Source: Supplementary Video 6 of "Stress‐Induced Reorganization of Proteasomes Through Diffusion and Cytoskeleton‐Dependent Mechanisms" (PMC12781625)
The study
The authors use human HEK293A cells gene-edited so that a proteasome subunit carries a fluorescent protein, and study where proteasomes are and how they move at rest, under stress and under imposed electrical potentials.

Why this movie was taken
It belongs to the single-cell patch clamp experiments. From the text it should show a patched cell expressing PSMD14-eGFP (a subunit of the 19S regulatory particle); the file itself does not name the cell line. Single panel, TIRF imaging, which mainly excites eGFP close to the coverslip. Colours are false colour for fluorescence intensity (apparently blue low, green middle, yellow to white high). The printed label gives the clamped potential: -100 mV (blue, hyperpolarising) or +100 mV (red, depolarising), switched every 30 s. Images were acquired at 60 ms per frame; for analysis, stacks were bleach-corrected and binned to 600 ms, but which interval this file uses is not stated. No clock is printed in the frames shown; the scale bar length is not given.

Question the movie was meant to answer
Does the proteasome signal near the coverslip depend on membrane potential, and if so, how and where in the cell?

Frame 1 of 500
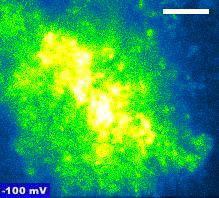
The system is the cell's protein-disposal machinery, seen in the thin layer of cytoplasm above the coverslip. PSMD14 is the deubiquitinase of the 19S regulatory particle: it strips ubiquitin chains from captured substrates as they are threaded into the 20S core for degradation. PSMD14-eGFP therefore reports mainly 19S-containing proteasomes, though not their activity. In other work, most proteasomes diffuse through the cytosol and nucleus, and some associate with membranes.

The patch pipette sets the voltage across the plasma membrane, and the experiment asks whether switching it every 30 s redistributes the proteasomes beneath. Ions screen the membrane's field within about a nanometre, so any response reaching deeper would probably need ion fluxes, membrane-bound partners or a change in cell shape or adhesion.

The cell is now held at -100 mV, more negative than HEK cells usually rest. Its proteasomes are unevenly distributed: PSMD14-eGFP is strongest in a patchy band across the cell's middle and weaker toward the margins, where a thin lobe carries discrete clusters. The band could mean more proteasomes there, or simply cytoplasm pressed closer to the glass, since TIRF brightness depends on both. One frame cannot attribute this pattern to voltage; it is the baseline for the first switch.

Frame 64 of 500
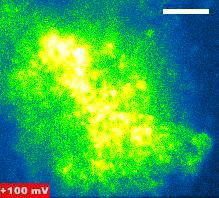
The cell gained proteasome signal across its whole basal layer while held at -100 mV, and after roughly 8 s at +100 mV, if frames are 600 ms apart, that gain has levelled off and just begun to reverse. PSMD14-eGFP rose by about a tenth over the last half of the first step, in the upper and lower parts of the central band and in the thin lobe alike, held steady around the switch, and has since slipped a few percent. Nothing changed abruptly with the voltage itself. The gain could be a slow effect of clamping the cell at -100 mV, or simply settling after the patch was made.

Within this shared change the patches keep turning over. The lower band filled in and small spots along the thin margin faded before the switch, so those changes cannot be responses to depolarisation. The strongest patch at the band's middle is now mottled, but individual foci mostly renew within a few seconds, so this alone means little. Foci renewing that fast inside a band that lasts suggests mobile proteasomes in a lasting zone, probably shaped by tethering, organelles or cytoplasm held close to the glass. The return to -100 mV will test whether the loss is reversible.

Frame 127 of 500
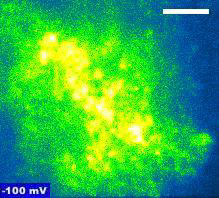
Under sustained depolarisation the cell's basal proteasome layer thinned by a little over a tenth from its plateau around the switch. PSMD14-eGFP declined in the upper and lower parts of the band and in the cytoplasm flanking it, with the steepest loss in the lower patch between about 13 and 27 s into +100 mV, if frames are 600 ms apart; the thin lobe hardly changed. The signal stayed low for several seconds after the return to -100 mV. By 16 s the upper band and the lower patch had each regained roughly half of their loss, the lower patch with the brightest new foci, while the flanking cytoplasm was only beginning to follow.

Bleaching alone cannot explain a recovery, and the cell kept its outline, which argues against large-scale retraction. A lag of seconds is far slower than membrane charging, so any voltage effect is probably indirect, through ion fluxes, altered tethering, or cytoplasm shifting slightly toward or away from the glass. In other work, HEK293 cells have their own voltage-gated potassium currents that open on depolarisation (PMC5903699), so ion movement is a plausible first step. One cycle gives only a suggestive match; the next depolarisation should dim the band again if voltage drives it.

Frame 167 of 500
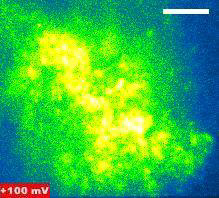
The cell rebuilt its basal proteasome layer at -100 mV, and after about 10 s of a second depolarisation, if frames are 600 ms apart, it has just begun to thin again. PSMD14-eGFP climbed through the rest of the -100 mV step in the upper band, lower patch, flanking cytoplasm and lobe together, regaining nearly all of the earlier whole-cell signal. It went on rising for about 4 s after the switch and then turned down. The upper band and the junction have lost several percent of their peak and the lower patch a little less, although it still holds bright foci.

The lobe is still gaining, and clusters have become more prominent toward it. Similar clusters came and went there at -100 mV, so voltage need not have caused them. The regions therefore turn at slightly different times around a shared rise and fall. This is unlike an immediate electrical attraction or repulsion and more like a slow process, such as ion or water movement, changing tethers or changing membrane-glass spacing, that keeps its direction for seconds after the voltage reverses. The remaining 20 s will show whether the decline continues as in the first cycle.

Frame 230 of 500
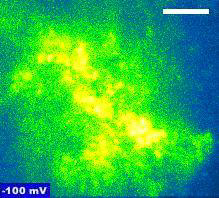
The cell's proteasome layer thinned again during the second depolarisation, as predicted, and is partly rebuilding at -100 mV. PSMD14-eGFP fell by about an eighth from its peak, gradually and nearly everywhere: along the upper band, in the flanking cytoplasm, in the lobe and its clusters, and in the lower patch, which lost about a tenth even though it kept a bright focus to the end of the step. The decline ran on for about 4 s after the return to -100 mV, if frames are 600 ms apart, before the signal turned upward.

The branch below the lower patch rebounded first, within about 13 s, then eased slightly; the lower patch has regained bright foci and extends toward the lobe, while the upper band is still broken. The same delayed fall and delayed recovery have now followed two full voltage cycles, which strengthens the link to voltage, although two cycles do not prove it. A lag at both switches points to an indirect response. The regional differences probably reflect local tethering or membrane-glass spacing. Because the cell margin stays in place, gross retraction is unlikely, but TIRF cannot separate proteasome recruitment from small changes in height.

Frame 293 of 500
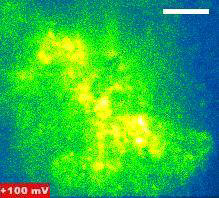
The cell has now thinned its basal proteasome layer for a third time under depolarisation, again after a delay. At -100 mV PSMD14-eGFP finished rejoining the upper and lower halves into one continuous band, and a bright cluster flared briefly at the lobe's tip. The band grew still stronger until about 6 s into +100 mV, if frames are 600 ms apart, and only then faded. Since that peak the upper band, junction, lower patch, branch and flanking cytoplasm have each lost roughly 10-15% and the lobe somewhat less.

A signal that peaks after the switch suggests a slow process with its own momentum, perhaps ion or water fluxes changing cell volume or membrane-glass spacing, or gradual release from tethers. Bright foci still appear in the lower patch late in the step, but its total signal keeps falling, so they are local turnover on top of the loss rather than a recovery. Three repeats with the same delayed rise and fall make coincidence less likely. The loss is shared by bright patches and dimmer cytoplasm, which favours a cell-wide change over release from a few sites. The thin lobe kept its edge, again arguing against retraction.

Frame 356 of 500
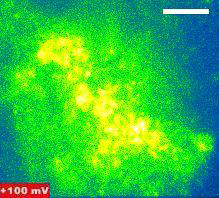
The cell rebuilt its basal proteasome layer at -100 mV for a third time, and the layer is still brightening about 3 s into the fourth depolarisation, if frames are 600 ms apart. Before that, PSMD14-eGFP went on falling to the end of the third depolarisation and for about 5 s after the return to -100 mV, in the upper arc, lower patch and flanking cytoplasm together. The turn upward therefore came only after the voltage had reversed. The lower patch and branch peaked by about 15 s and then eased before strengthening again; the upper arc took longer, so the later part of the step shows a plateau rather than a steady climb.

The latest gain is shared: the upper arc and junction strengthened, as did the surrounding cytoplasm, the lobe and a cluster at its tip, while the lower patch held level. The early part of the third depolarisation looked the same. A gain shared by dim and bright regions probably reflects cytoplasm moving slightly closer to the glass, although wider proteasome recruitment could look the same. If the pattern repeats, thinning should follow later in this step.

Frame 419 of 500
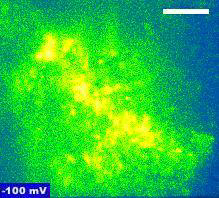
The cell thinned its basal proteasome layer during the fourth depolarisation, as predicted, and after about 11 s back at -100 mV has only just started to rebuild it, if frames are 600 ms apart. PSMD14-eGFP peaked about 7 s into +100 mV, then declined through the rest of the step and for about 8 s beyond it. From peak to trough the whole-cell signal lost about an eighth, close to the earlier cycles. The lower patch kept bright foci until near the end of the step, but its total signal was falling with the rest.

After the return to -100 mV, foci flared in the lower half and in the branch below it, yet the lower patch as a whole reached its lowest level at about 8 s, at the same time as the junction and upper arc. All three have since edged upward, while the branch is still dim. No part of the band clearly leads this recovery. The delayed turning point at each switch has now repeated through four depolarisations, which fits a slow process driven by voltage with local turnover superimposed.

The lobe lost its tip cluster, dimmed with the band and reshaped from rounded to pointed, with its tip advancing very slightly. It did not retract, but small changes in adhesion or height remain possible.

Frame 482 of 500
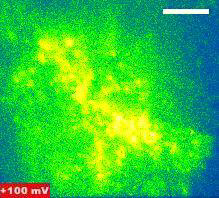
The cell rebuilt its basal proteasome layer during the -100 mV step, carried the gain into the fifth depolarisation, and about 19 s in, if frames are 600 ms apart, has begun to lose it again. PSMD14-eGFP rose by about a tenth from its trough to the end of the -100 mV step. The branch below the lower patch recovered first, the lower patch and lobe followed, and the upper arc stayed broken into spots and gained only in the last few seconds. The layer then strengthened for about 13 s at +100 mV, mainly in the lower patch, junction and flanking cytoplasm. It has since fallen a few percent, most clearly in the upper arc and branch, and the lower patch remains broad and strong.

This is the same delayed rise and fall as before with a longer delay, so strong signal at +100 mV does not contradict a voltage effect: the slow response is carried past the switch. The cytoplasm of the thin lobe brightened together with the band and the area along its lower edge filled in, which suggests that closer cell-glass contact contributes, though proteasome recruitment remains possible.

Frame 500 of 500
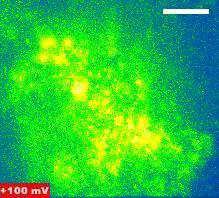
The cell's basal proteasome layer thinned late in the fifth depolarisation as well, across regions that differ greatly in brightness. From the peak about 13 s into the step to the end at 30 s, if frames are 600 ms apart, the upper arc, junction, lower patch, branch and thin lobe each lost roughly a tenth of their PSMD14-eGFP signal. Much of that loss fell in these last 11 s, when the upper arc also split into separate spots and the junction loosened. The lower patch is still the strongest zone but has dimmed with the rest. The lobe's tip held position, which fits slight lifting from the glass without retraction.

One compact focus at the foot of the upper arc faded and returned twice within about 5 s at constant voltage. Local exchange, or small height changes, therefore run much faster than the voltage cycle.

Thinning has now followed all five depolarisations, and rebuilding all four returns to -100 mV recorded after one. Voltage therefore very probably drives a slow, cell-wide change in this layer, indirectly, through ion or water fluxes, tethering or membrane height. The recording ends before another return to -100 mV, so this last loss was not tested for reversal.

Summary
Proteasomes degrade ubiquitin-tagged proteins. PSMD14-eGFP marks mainly the 19S-containing proteasomes in the thin cytoplasm above the glass, while the patch pipette sets the membrane potential. The label switches every 50 frames, so 30 s steps mean 600 ms per frame and a 300 s movie of ten steps.

The cell's basal proteasome layer rose and fell with the voltage. It gained signal during all five -100 mV steps and lost it by the end of all five +100 mV steps. Each rise ran on for about 4-13 s into the next depolarisation, except the first, which levelled off near the switch, and each fall ran up to 8 s past the return. From peak to trough the displayed signal fell by about 12-14% in the four complete cycles. Individual foci meanwhile renewed within a few seconds at constant voltage.

Contrast also fell over the movie while cell-free areas roughly doubled in displayed brightness, possibly from bleach correction, so the long-term decline is not interpretable.

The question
Yes, for this cell. About two thirds of the variation in its whole-cell signal, around the slow trend, occurred at the 60 s voltage period. Because the response lags, single frames mislead: the signal is still high early at +100 mV (frames 356, 482) and still low early at -100 mV (frame 419).

The change was nearly cell-wide. The upper arc, junction, lower patch, branch and lobe moved largely together. The fractional change was largest in the moderately bright cytoplasm flanking the band on the lobe's side, and smallest in the dim cytoplasm, with little regular response at the margin opposite the lobe. No region reliably led the recovery.

The companion movies show variation. In Video 5, with 60 s steps, the central, presumably patched, cell lost 12-14% at +100 mV and regained about 7% at -100 mV, while two neighbours did not follow. The cell in Video 7 and two of the four panels in Video 8 showed no clear response at the voltage period; what those samples are was not given.

The mechanism remains unresolved. The lag argues against direct electrical pulling, and a change shared by bright and dim regions fits cytoplasm shifting toward or away from the glass, but TIRF cannot separate that from proteasome recruitment.

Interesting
1. The turning points came progressively later, with peaks moving from around the switch to about 13 s after depolarisation and troughs from about 1 to 8 s after the return. The cell's ion balance or volume may be drifting during recording. My confidence is moderate for the pattern, low for the cause. Vary step length, log the clamp current and series resistance, and add a constant-voltage control.

2. A compact focus at the foot of the upper arc marks a lasting bright site, yet late on it vanished and returned twice within about 5 s. It could be a tethering site, an organelle-free pocket or a close-contact point. Two-colour TIRF with a free cytosolic protein and ER or adhesion markers, plus local photobleaching, would separate these.

3. The thin lobe brightened and dimmed with the band while its tip barely moved, and it became pointed late in the fourth depolarisation. Its height or adhesion may change with voltage. I am confident of the shared brightness change only. Interference reflection microscopy during clamping, or dividing by a free cytosolic or membrane marker, would measure the gap to the glass.

